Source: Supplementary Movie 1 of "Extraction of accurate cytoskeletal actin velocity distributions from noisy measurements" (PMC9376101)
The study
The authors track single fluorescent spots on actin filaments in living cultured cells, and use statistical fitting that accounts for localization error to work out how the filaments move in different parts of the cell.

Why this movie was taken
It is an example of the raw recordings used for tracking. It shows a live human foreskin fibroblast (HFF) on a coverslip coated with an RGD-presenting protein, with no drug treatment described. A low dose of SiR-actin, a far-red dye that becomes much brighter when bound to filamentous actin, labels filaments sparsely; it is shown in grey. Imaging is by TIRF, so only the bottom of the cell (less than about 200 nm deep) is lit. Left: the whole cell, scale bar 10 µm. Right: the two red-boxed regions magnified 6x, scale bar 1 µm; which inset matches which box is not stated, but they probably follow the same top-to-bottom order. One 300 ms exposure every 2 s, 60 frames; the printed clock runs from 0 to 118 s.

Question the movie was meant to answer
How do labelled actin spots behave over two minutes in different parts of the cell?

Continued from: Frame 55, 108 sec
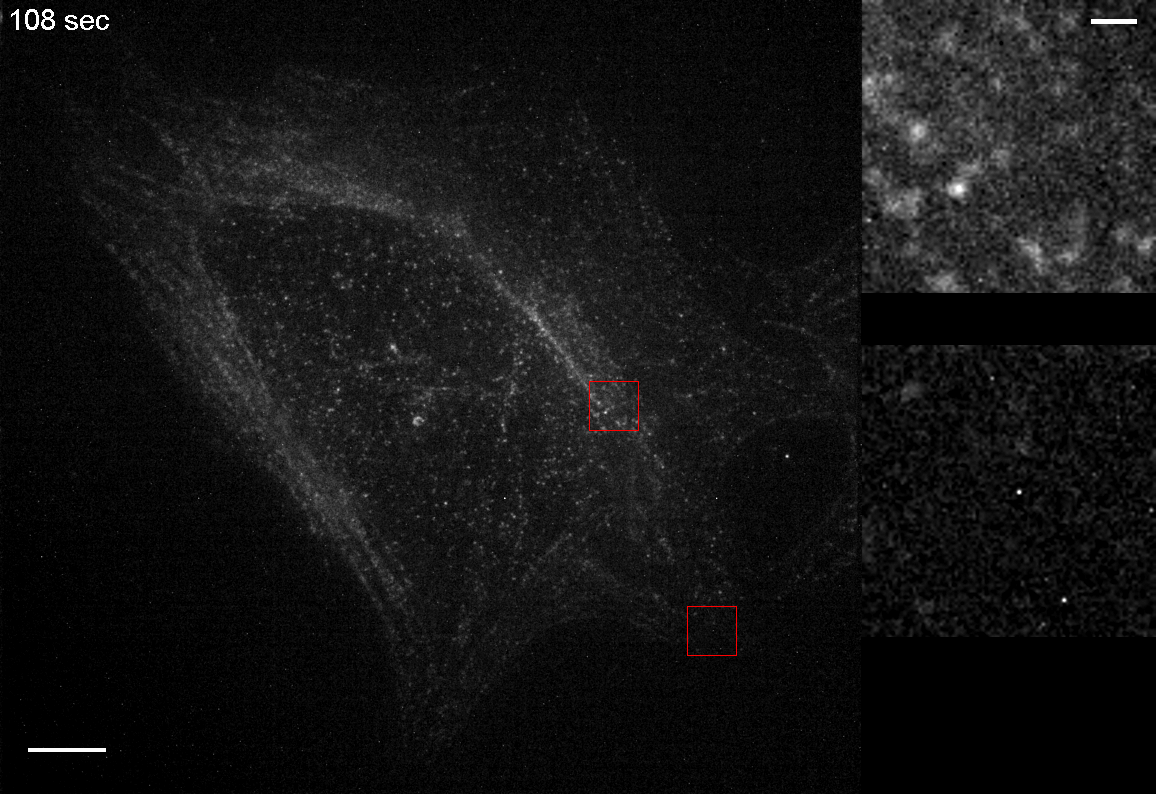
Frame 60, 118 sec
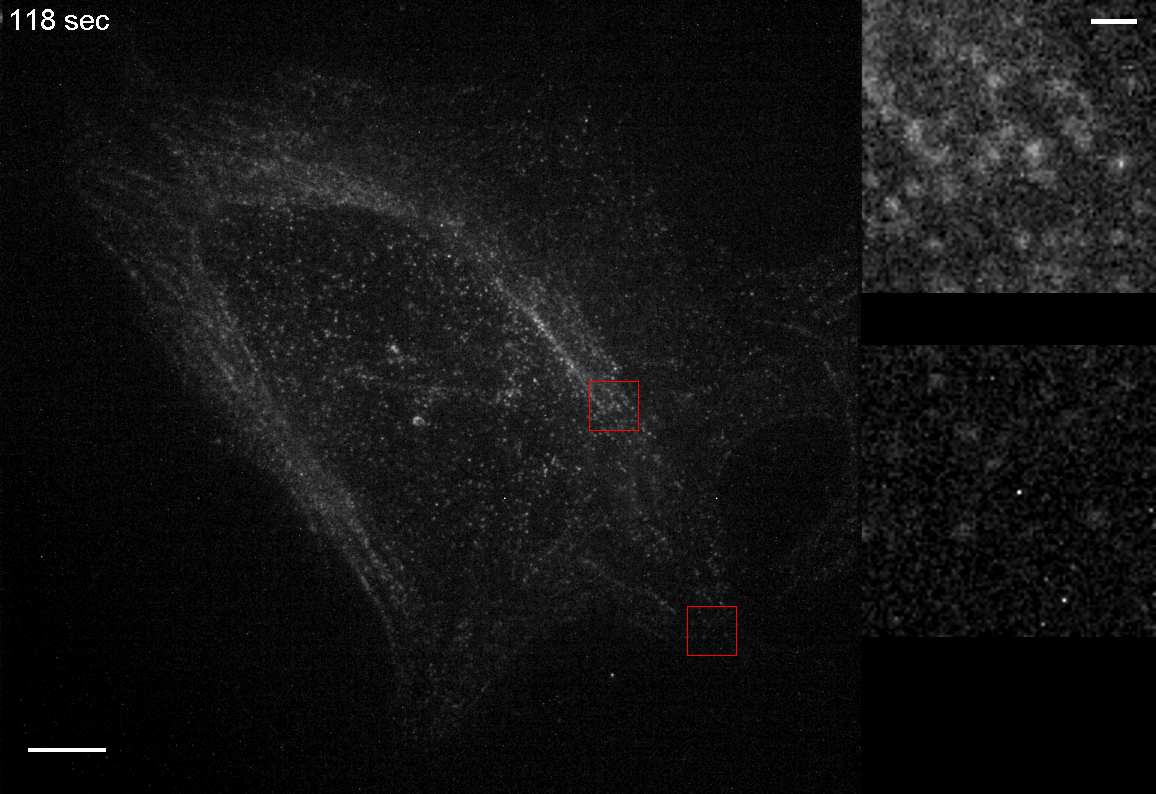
The fibroblast's bundle moves slowly and unevenly rather than sliding steadily. The spot that shifted up to 108 s moves little more than 0.1 µm by 118 s, whereas 30 nm/s should have carried it about 0.3 µm, so its earlier shift was a brief pull or one filament replacing another. The spot beside the crossing streak creeps about 0.1 µm from 108 to 116 s, the same way as the bundle's general drift, then fades by 118 s. The streak breaks into a row of spots at 114 s, still traceable at 116 s, so several labelled filaments probably mark the same crossing actin.

At the corner tip, one spot at the edge of the inset holds still from 112 to 116 s, then fades; it is too brief, and too cut off by the edge, to test the inward flow seen earlier.

Over two minutes the outline and most stress fibres persist, although the diagonal bundle's bend has rounded. Spots come and go within seconds to tens of seconds, and together they creep inward: roughly 15-20 nm/s at the corner tip, about 10 in the boxed bundle, some 5 around the margins generally and near zero at the centre. Single steps are close to localization error, so statistical tracking is needed to resolve individual speeds.

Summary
This fibroblast grips RGD-coated glass through integrins. In such cells, myosin II tensions stress fibres anchored at adhesions while their filaments are rebuilt. Here the outline and most stress fibres persist from 0 to 118 s, but the actin within is moving: labelled spots creep from the margins toward the centre on all sides. Opposite sides move in opposite directions, so this is centripetal flow, not stage drift. An outline that holds while actin flows inward implies that assembly at edges and adhesions replaces it, although neither assembly, force nor adhesions were imaged.

Labelled spots change much faster than the fibres carrying them. In the bundle inset, rows alternate between spots and streaks (14, 28, 44 s), scatter by 60 s and regain strong spots by 90 s. The corner tip gains spots at 58-60 s and is almost empty by 70 s, without visible advance. Total signal falls by about 60%, mostly from bleaching, which thins the label and separates spots.

One structure changes lastingly: the diagonal bundle keeps a sharp bend with a short outward spur to about 46-48 s, softens by 60 s and stays a rounded arch.

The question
Spots live seconds to tens of seconds and drift slowly inward, at speeds that depend on place. Group drift is about 15-20 nm/s at the corner tip, 10 nm/s along the boxed bundle and lower corner, 5 nm/s around the margins generally, and near 1 nm/s at the centre. Single tip spots show it: one moves about 0.8 µm toward the cell body from 36 to 66 s, another about 0.4 µm from 84 to 108 s. These fit other cells, where actin passes over mature adhesions at 10-20 nm/s (PMC10733299) and fibres lengthen from adhesions at about 4 nm/s (PMC4714978). Bundle spots vary: some stay within 0.1 µm for many seconds, while one shifts about 0.5 µm at 92-108 s, then little. Fast steps may be one filament replacing another, which is why localization error and statistics matter.

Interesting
First, the diagonal bundle's bend rounds between about 48 and 64 s as its spur disappears, and its brightest part moves roughly a micrometre inward. A bend in a tense cable implies a sideways pull, so a linking fibre or its attachment may have let go. Confidence in the change is good, in the cause low, since label loss or lift could redraw the arch. Imaging densely labelled actin with paxillin, then laser-cutting side fibres, would test this.

Second, fading is uneven: the upper margin keeps about 28% of its signal, the flank 39% and the centre 49%. Central filaments may turn over and rebind dye faster, or outer actin may lift. The pattern is clear, the cause uncertain. Photobleaching recovery and multi-angle TIRF would separate these.

Third, a bright central body is a ring, clear by 14-28 s and hidden at 0 s by saturation; it neither moves with the flow nor disperses. A dimmer ring of spots nearby fades by about 60 s. They could be actin-coated vesicles, podosome-like structures or dye deposits. Confidence in their identity is low. LifeAct with membrane, lysosome and cortactin markers would test it.

